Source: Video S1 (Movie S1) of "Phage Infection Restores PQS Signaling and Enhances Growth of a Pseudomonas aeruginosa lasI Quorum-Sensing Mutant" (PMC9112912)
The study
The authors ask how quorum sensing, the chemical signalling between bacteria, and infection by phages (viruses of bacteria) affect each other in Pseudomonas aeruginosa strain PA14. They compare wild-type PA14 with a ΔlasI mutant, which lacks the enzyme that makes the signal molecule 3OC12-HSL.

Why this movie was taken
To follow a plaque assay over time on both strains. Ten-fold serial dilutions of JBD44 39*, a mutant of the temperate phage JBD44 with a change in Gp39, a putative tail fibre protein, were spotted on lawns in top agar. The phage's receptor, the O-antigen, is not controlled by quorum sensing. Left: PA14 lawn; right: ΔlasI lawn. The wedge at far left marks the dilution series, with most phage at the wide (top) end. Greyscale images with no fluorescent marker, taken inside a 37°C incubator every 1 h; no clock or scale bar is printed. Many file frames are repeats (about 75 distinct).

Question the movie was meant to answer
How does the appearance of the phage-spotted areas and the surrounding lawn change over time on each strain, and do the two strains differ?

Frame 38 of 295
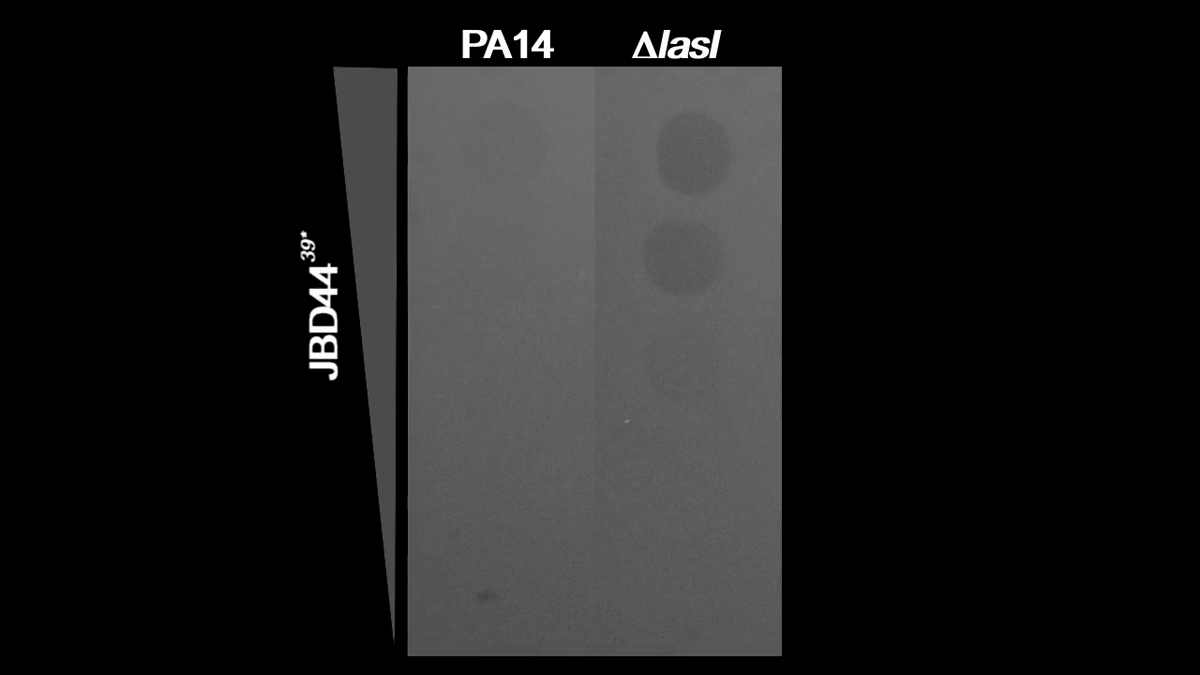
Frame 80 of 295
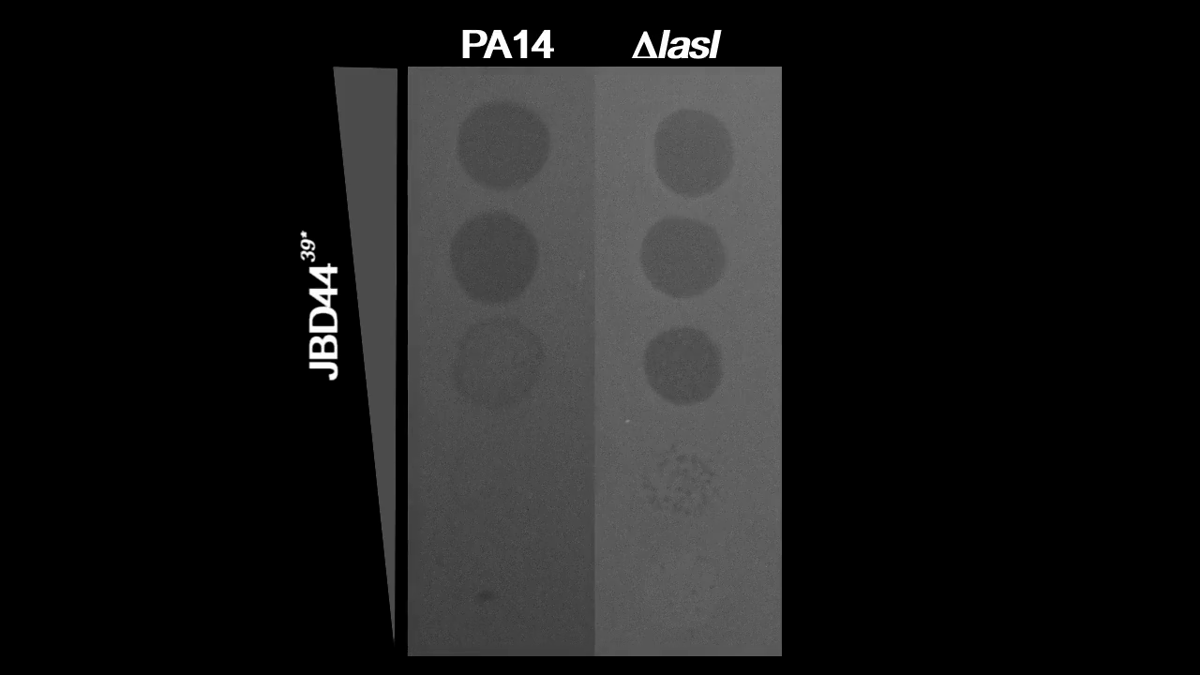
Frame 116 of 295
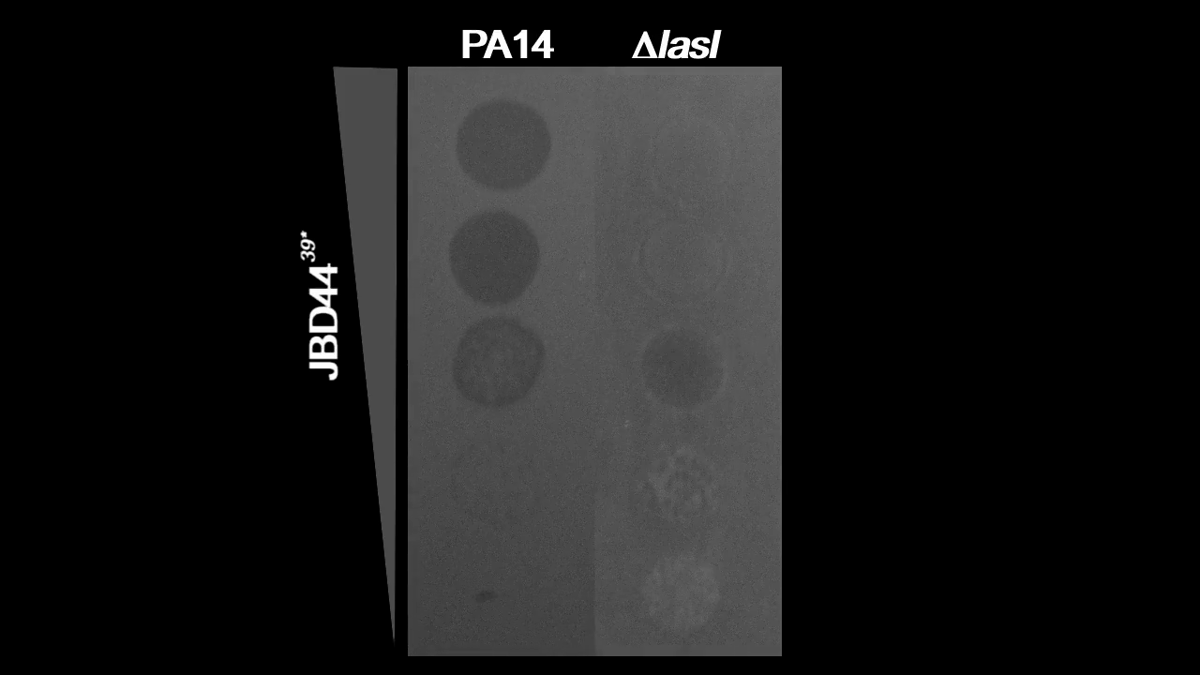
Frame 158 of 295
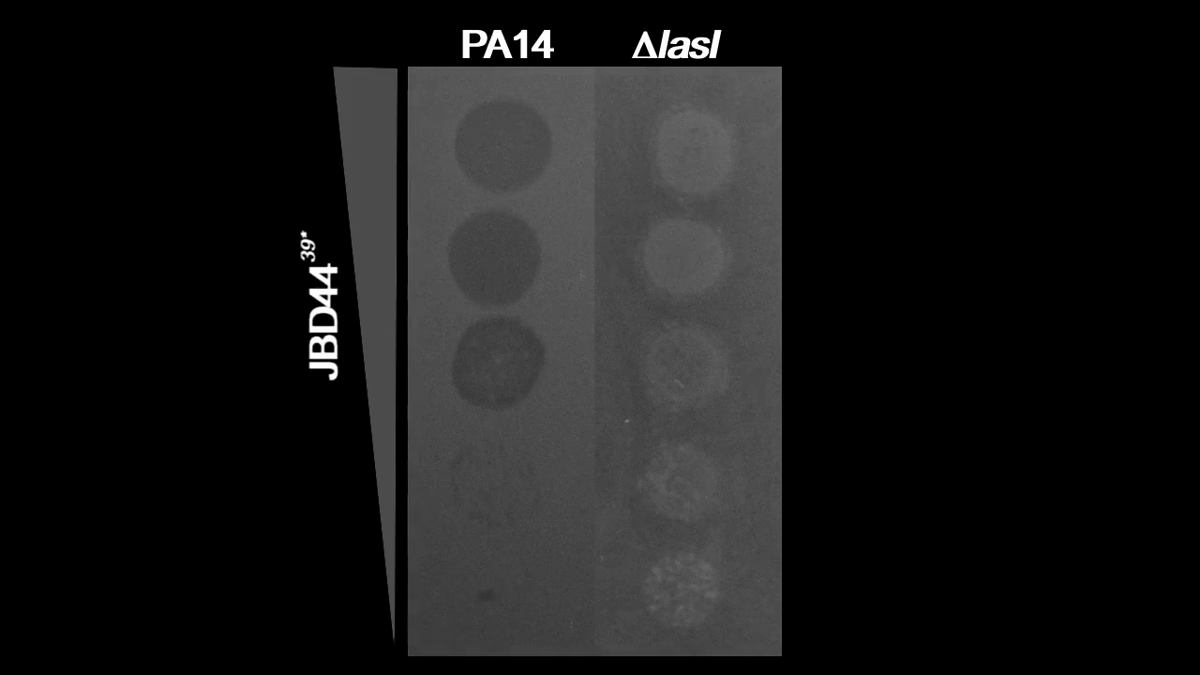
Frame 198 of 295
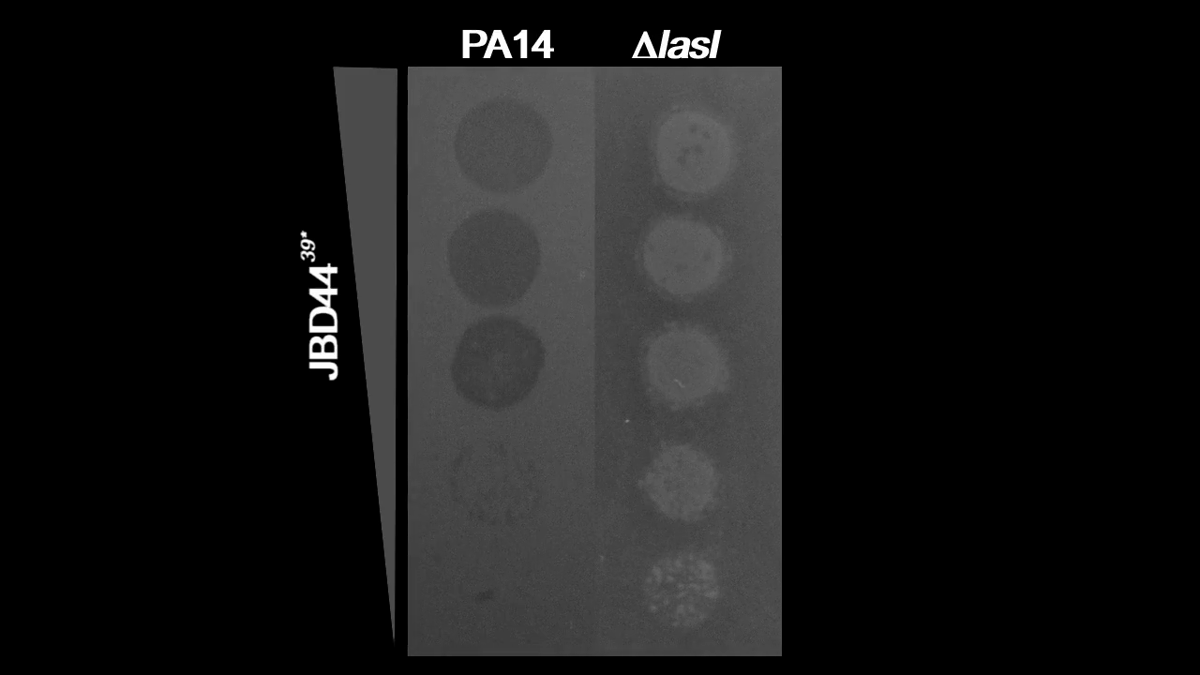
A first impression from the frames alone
The weakest ΔlasI infection brightens as a whole disc before the lawn visibly dims, then resolves into bright patches. Seen: at about frame 80 the fifth spot holds only faint dark specks. By frames 91-100 the whole disc is brighter than the surrounding lawn, although no confluent clearing came first. By frames 116-149 it has become punctate bright patches. The gain starts before the obvious dimming of the upper ΔlasI lawn at about frames 108-116. Persistence in a dying lawn therefore cannot fully explain it: phage-exposed cells appear to gain density or scattering first. Inference: with few founding phage, a disc-wide early effect suggests a diffusible cue (lysate nutrients, a signal or a phage product) or rapid spread of phage that leaves lysogens. The later patches could then be the true lysogen or mutant clones. Carry-over of PA14-made autoinducer in the stock should be weakest at this dilution, which argues against it, but an undiluted component such as the diluent buffer remains possible. No comparable bright disc is seen on PA14.

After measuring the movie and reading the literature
Weakest phage drop leaves a bright lawn disc
In one spot of one movie, where the most dilute phage drop was placed on the signalling-mutant lawn, the whole drop footprint became brighter than its surroundings at about 13 hours and later broke into bright patches; its sharp, fixed edge suggests something laid down evenly with the drop rather than something spreading from the few plaques, but no phage-free drop was shown to test this.

A PA14 ΔlasI lawn is reported to lyse itself, and temperate phage to produce islands of better growth in it. The first reader noticed that the weakest drop seems to skip the killing step: the whole disc brightens, then breaks into patches. That is real, in one spot of one movie. Of 49 hourly images, spot 5 stays within 1 grey level of its surroundings until hour 12, is +2.6 at hour 13 and +6.1 at hour 17. The step exceeds all 33 lawn tiles tested, and 40 of 40 small squares in the disc exceed the lawn's 99th percentile; the matching PA14 spot does nothing. Only 3-5 resolved plaques came first.

The cause is untested. No diluent-only drop, phage-removed lysate or hourly cell count is shown. Brightness is relative, so greater density is not shown, and the disc leads visible lawn mottling by only one to two hours.

A cue or phage spreading from a few founders fits poorly. The disc appears at full size and its edge does not move from hour 13 to 24. Brightness does not rise toward plaques. One plaque-like spot outside the disc has no bright surround, while one tail off the disc without a detected plaque brightens, perhaps a smear of liquid. I favour something laid down evenly with the drop, about 45%; a drop-wide but phage-dependent exposure remains possible, about 25%.

Several results go against me. Between-plaque lawn in spot 4, with tenfold more phage, also brightens, but slower: about +0.7 against +2.3 at hour 13, nearly equal only by hour 18. The same phage series leaves no discs on 6 of 6 lysogenic ΔlasI lawns in Fig. S3A. Other dilute ΔlasI spots in Figs 1B, 1E and 3 show patches without a disc, at single times. The diluent's magnesium is no higher than the agar's. All 3 plaques measured end brighter than the disc median, though the wider plaque-to-patch match is within chance. The patches are mostly the disc's own texture sharpening.

Fig. 2A already displays specks at 12 h, the pale disc at 18 h and patches from 24 h, without comment. There the patches look ochre, not green as in spots 1-4, so they may be a different response. The authors propose a released signal acting on neighbours. What is left as new is a small, unreplicated detail of a published effect.

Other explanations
1) Phage- or lysate-dependent but drop-wide exposure without visible plaques, about 25%. For: 0 of 6 lysogen lawns show discs; PA14 shows none. Against: tenfold more phage in spot 4 gives a slower, not larger, early gain; few plaques in spot 5.
2) Only the lawn dims and the footprint is spared, about 15%. For: mottling leaves baseline within 1-2 h of disc onset, exposure uncontrolled. It still needs a reason for the footprint, so it overlaps with the best explanation.
3) Cue or phage spreading from plaques (first reader's idea; authors propose released C4-HSL acting on neighbours), about 10%. For: plaques end bright, and late brightness is higher near them (+1.9), but within the rotation null (-0.35, sd 1.65, rank 0.88). Against: fixed edge, no gradient, 1 outside plaque without halo, 1 plaque-free bright tail.
4) Camera or exposure artefact, below 5%. Against: local, persistent, 40 of 40 squares above the lawn's 99th percentile, absent in PA14.
Late patches as clones founded by plaques: not established; about 18 patches against 3-5 resolved plaques.

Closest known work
Nearest: PMC9112912 (source, opened). Same movie and the general phage-enhanced growth of ΔlasI. Left as new: only the description that, in 1 spot, a whole disc brightens without confluent lysis first; it is visible in Fig. 2A but not described.
PMC10250642 (excerpts opened): HHQ accumulation drives Pf4-mediated autolysis in PAO1 pqsL colony biofilms; relevant to lawn failure; no phage-drop disc in the passages read.
PMC12032407 (excerpts opened): confirms autolysis in PA14 ΔlasI and ΔlasR; no phage-drop effect in the passages read.
PMC3923063 (search entry only, not opened): lasR mutants overproduce pyocyanin in stationary phase.
Searches on drop or diluent effects, growth around plaques and lysogen overgrowth returned no match among the entries shown; this is not a complete search.

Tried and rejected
PA14 panel as exposure reference: rejected, fluctuations are not shared. First lawn-texture measure: spoiled by crop edges, replaced by a masked, flattened one. My first draft said onset and size hardly depend on dose: withdrawn, spot 4 is clearly slower at k13-16. Plaque origin of late patches: within the rotation null, although 3 of 3 plaques end above the disc median. Outward spread of the disc: none. Plaque counts vary with threshold (3 to 5) and are lower bounds.

